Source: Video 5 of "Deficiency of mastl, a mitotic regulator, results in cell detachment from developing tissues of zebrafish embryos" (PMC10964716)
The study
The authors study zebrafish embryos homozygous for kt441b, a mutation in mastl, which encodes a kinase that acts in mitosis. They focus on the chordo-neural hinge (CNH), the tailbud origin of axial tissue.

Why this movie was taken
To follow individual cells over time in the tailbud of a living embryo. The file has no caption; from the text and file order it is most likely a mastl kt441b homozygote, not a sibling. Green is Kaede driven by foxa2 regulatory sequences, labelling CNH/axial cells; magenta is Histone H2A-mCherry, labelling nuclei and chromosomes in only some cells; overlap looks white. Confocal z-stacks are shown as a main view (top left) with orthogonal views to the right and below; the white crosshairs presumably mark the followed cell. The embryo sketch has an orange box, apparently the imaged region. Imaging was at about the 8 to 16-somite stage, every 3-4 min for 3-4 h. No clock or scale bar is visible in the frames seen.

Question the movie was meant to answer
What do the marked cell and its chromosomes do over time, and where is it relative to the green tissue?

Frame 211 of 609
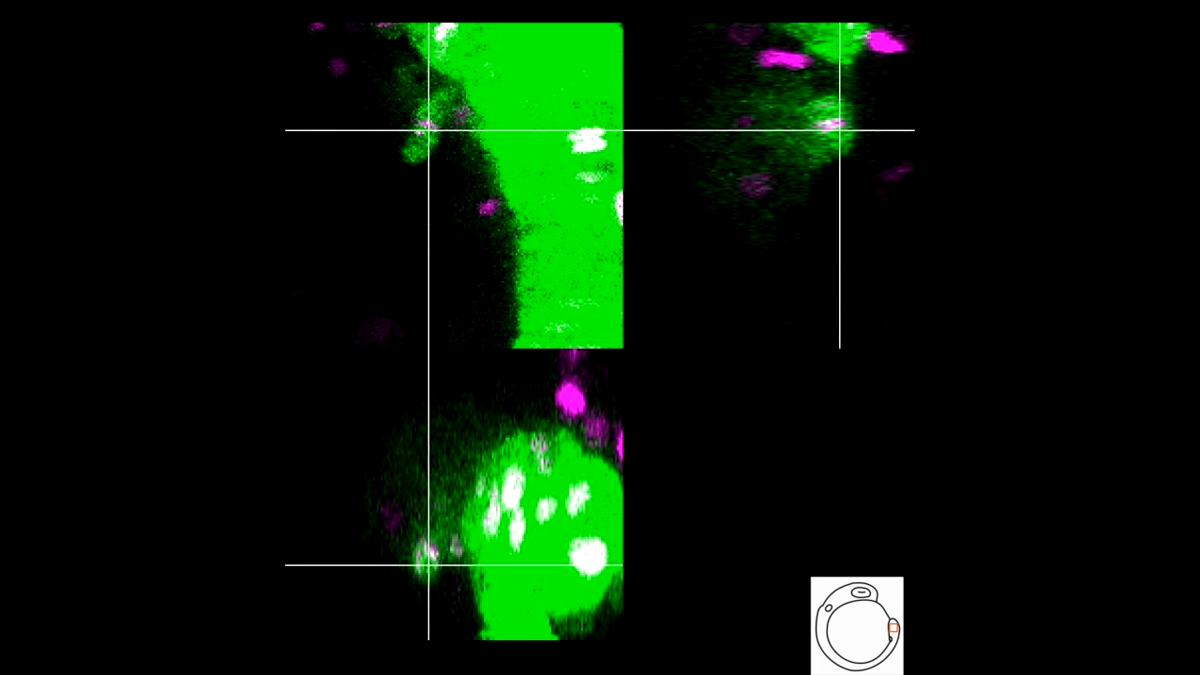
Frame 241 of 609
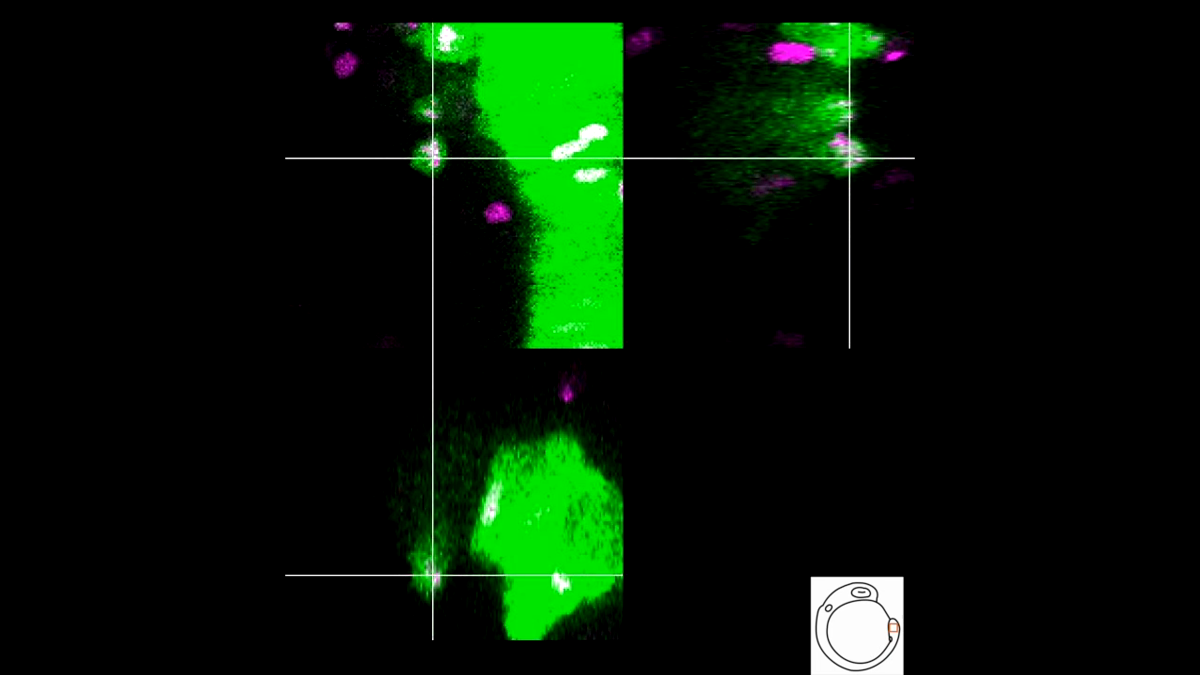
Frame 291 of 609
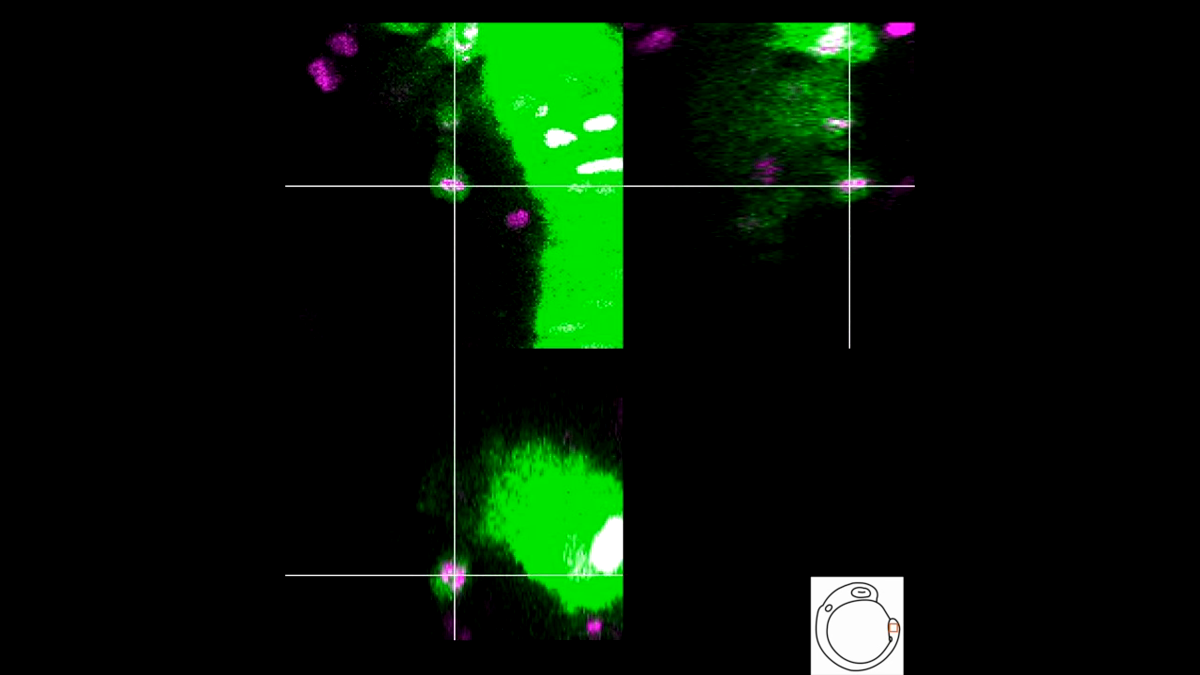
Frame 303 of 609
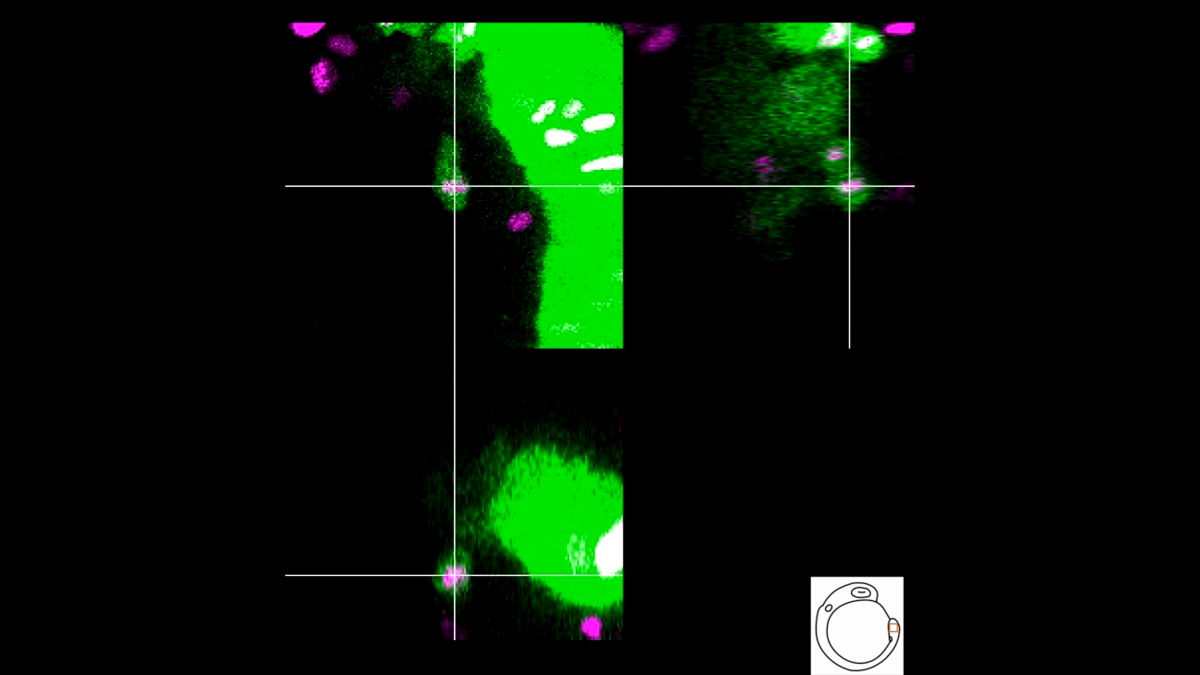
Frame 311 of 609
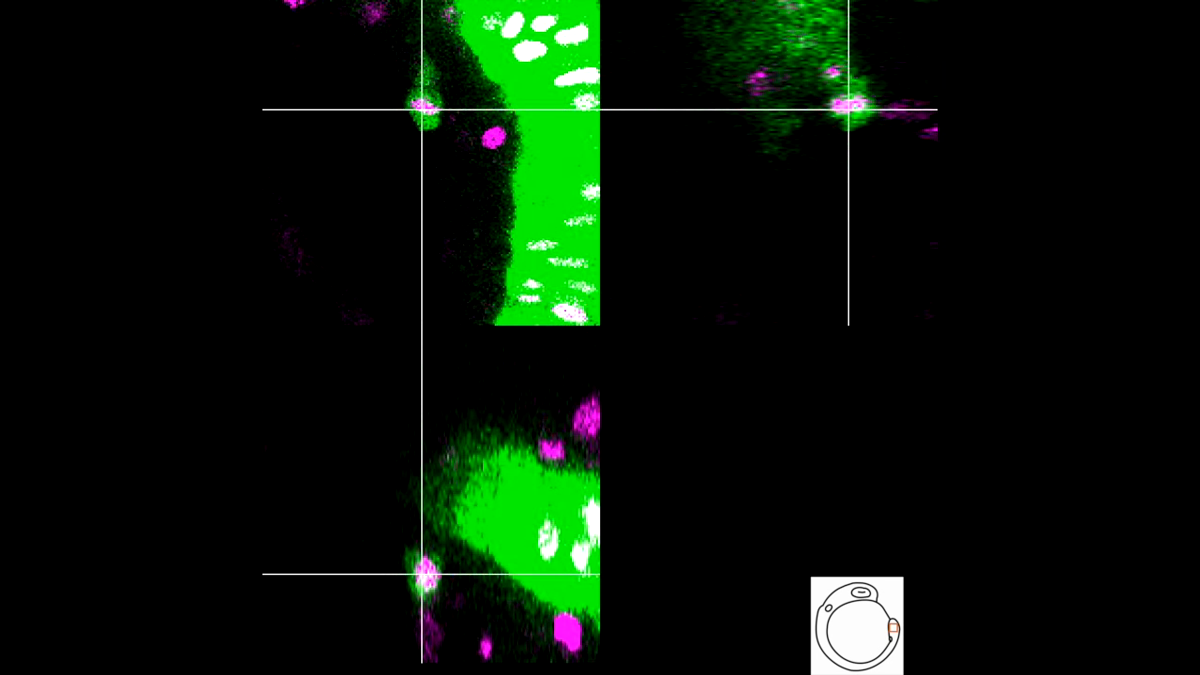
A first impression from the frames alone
Division places one Kaede-positive daughter outside the core, where it stays. The mother begins at the border, and after the split the followed daughter is separated from strong Kaede by a dark gap that it never crosses again. It slips past a Kaede-negative nucleus and moves to the level of the core's lower face, while the sister ends nearer the border according to the notes on the companion film. A mitotic defect may therefore become a tissue-allocation defect: a slow division costs the cell its contacts, and one daughter is lost from the axial pool. The reverse order is possible, since the cell was already marginal before anaphase, so leaving may have come first.

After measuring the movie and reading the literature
Dividing cell loosens from tailbud core, then splits
In one zebrafish embryo with faulty cell division, a cell stuck in division loosened from the central tailbud tissue before it split, and one daughter stayed away while its sister drifted back near the tissue, an event the authors already show.

What could not be tested comes first: nothing here shows that slow mitosis causes a cell to leave. That needs mitotic arrest in wild type, transplants, or exit rates for unselected border cells. The movie gives one mother and two daughters.

The cell starts at the edge of the green tailbud core (CNH), in what is very probably a mastl mutant. The first reader said division places one daughter outside, where it stays. The staying is confirmed for 1 of 1 followed daughter in the main view: 59 px from strong green at frame 241, 145 px at 601, with almost no green between from 421 on. In the lower slice other green tissue approaches at 381 and 581-601, so 'never' is too strong.

The placing by division is not confirmed. Before the split the lower-view distance rises from 21-34 to 49-55 px and the green bridge falls to about half the cell's brightness (visible). Two chromatin masses resolve only at about 231-241, and both daughters are then outside. Against this reading, the main-view gap is complete only at 231, the bridge there halves in a single sampled frame, and distances vary with display gain. So the mother loosened first; full separation came at or after the split. I put loosening first at 80%.

Video4 is the same mother (red-channel correlation 0.99 to frame 225) followed through the sister, which comes within 1 px of the core at 411, moves out again to 36-40 px, and ends 16-20 px off in one view and 30-35 in the other. In the second pair, Videos 2 and 3, one daughter returns and the other ends slightly outside, so sisters differ in 2 of 2 mothers; but the outside one also reads 0-1 px in one view for a time.

The source paper contains the finding. Figure 5D shows this cell as 'detached and then divided', and Supplementary Figure S3 has that class with 2 daughters, both outside. The order is the minority one: 10 of 12 traced daughters are in the class detaching after division, and 3 of 12 re-entered. The paper reports 12 of 12 traced detachments in mitosis and proposes reduced adhesion, which remains a proposal.

Left over is a distance curve and a brief return by one sister. Unequal sister placement with tethering is already known in intestinal organoids. I score this low.

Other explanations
1. Division itself ejects one daughter. For: complete separation in the main view appears at about 231, with the split; Fig. S3 puts 10 of 12 traced daughters in that class. Against, for this mother: bridge thinning before the split, both daughters outside, and the Fig. 5D legend. About 15% for this mother.
2. Marginal position came first and mitosis is incidental. For: at the border from frame 1; reverse tracking selects leavers. Against: 12 of 12 in mitosis. About 25%; not separable in this movie.
3. The core recedes as the tail extends while the cell stays. For: the core edge bends away and the view is re-framed. Against: bridge thins, and the sister comes nearer. Not separately measured; about 40% as a contributor to the late distance.
4. Gain or splice artefact makes the gap. The gap persists in the higher-gain display after 211, so under 5% for its existence; but the distance values are gain-dependent.

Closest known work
Nearest: PMC10964716 (opened; the source): same cell, same event, same order, same proposed cause. Left as new: only a distance and bridge curve, and the sister's brief approach, for one pair.
PMC5702049 (opened, passages): in intestinal organoids 30% of mitotic sisters separate, one near its birthplace and one displaced, helped by basal tethering. Same: unequal sister placement; differs: normal gut epithelium, no mitotic delay.
PMC7459116 (opened, passages): neural progenitors detach after adherens-junction damage and die. Same: adhesion loss and departure; differs: not caused by mitosis.
PMC12324399 (abstract in search only): mitotic rounding reduces basal contact and daughters reinsert.

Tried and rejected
Distance to the strong core as sole evidence of early leaving: rejected, because it is gain-dependent (53-60 px at frames 1-31, when the cell sits at the border). Low-threshold distance: reads 0 until 231 through haze or the thin strand, so it argues against complete early separation. YZ distance: often undefined because the core is absent from that slice. Timing from frame number: rejected; by the Fig. 5D match about 12 steps before the split would span 94 min, more than 3-4 min each, so hidden time at re-framing points is likely (inference). Five literature searches found no second paper on mitotic delay causing tailbud detachment; a limited search.

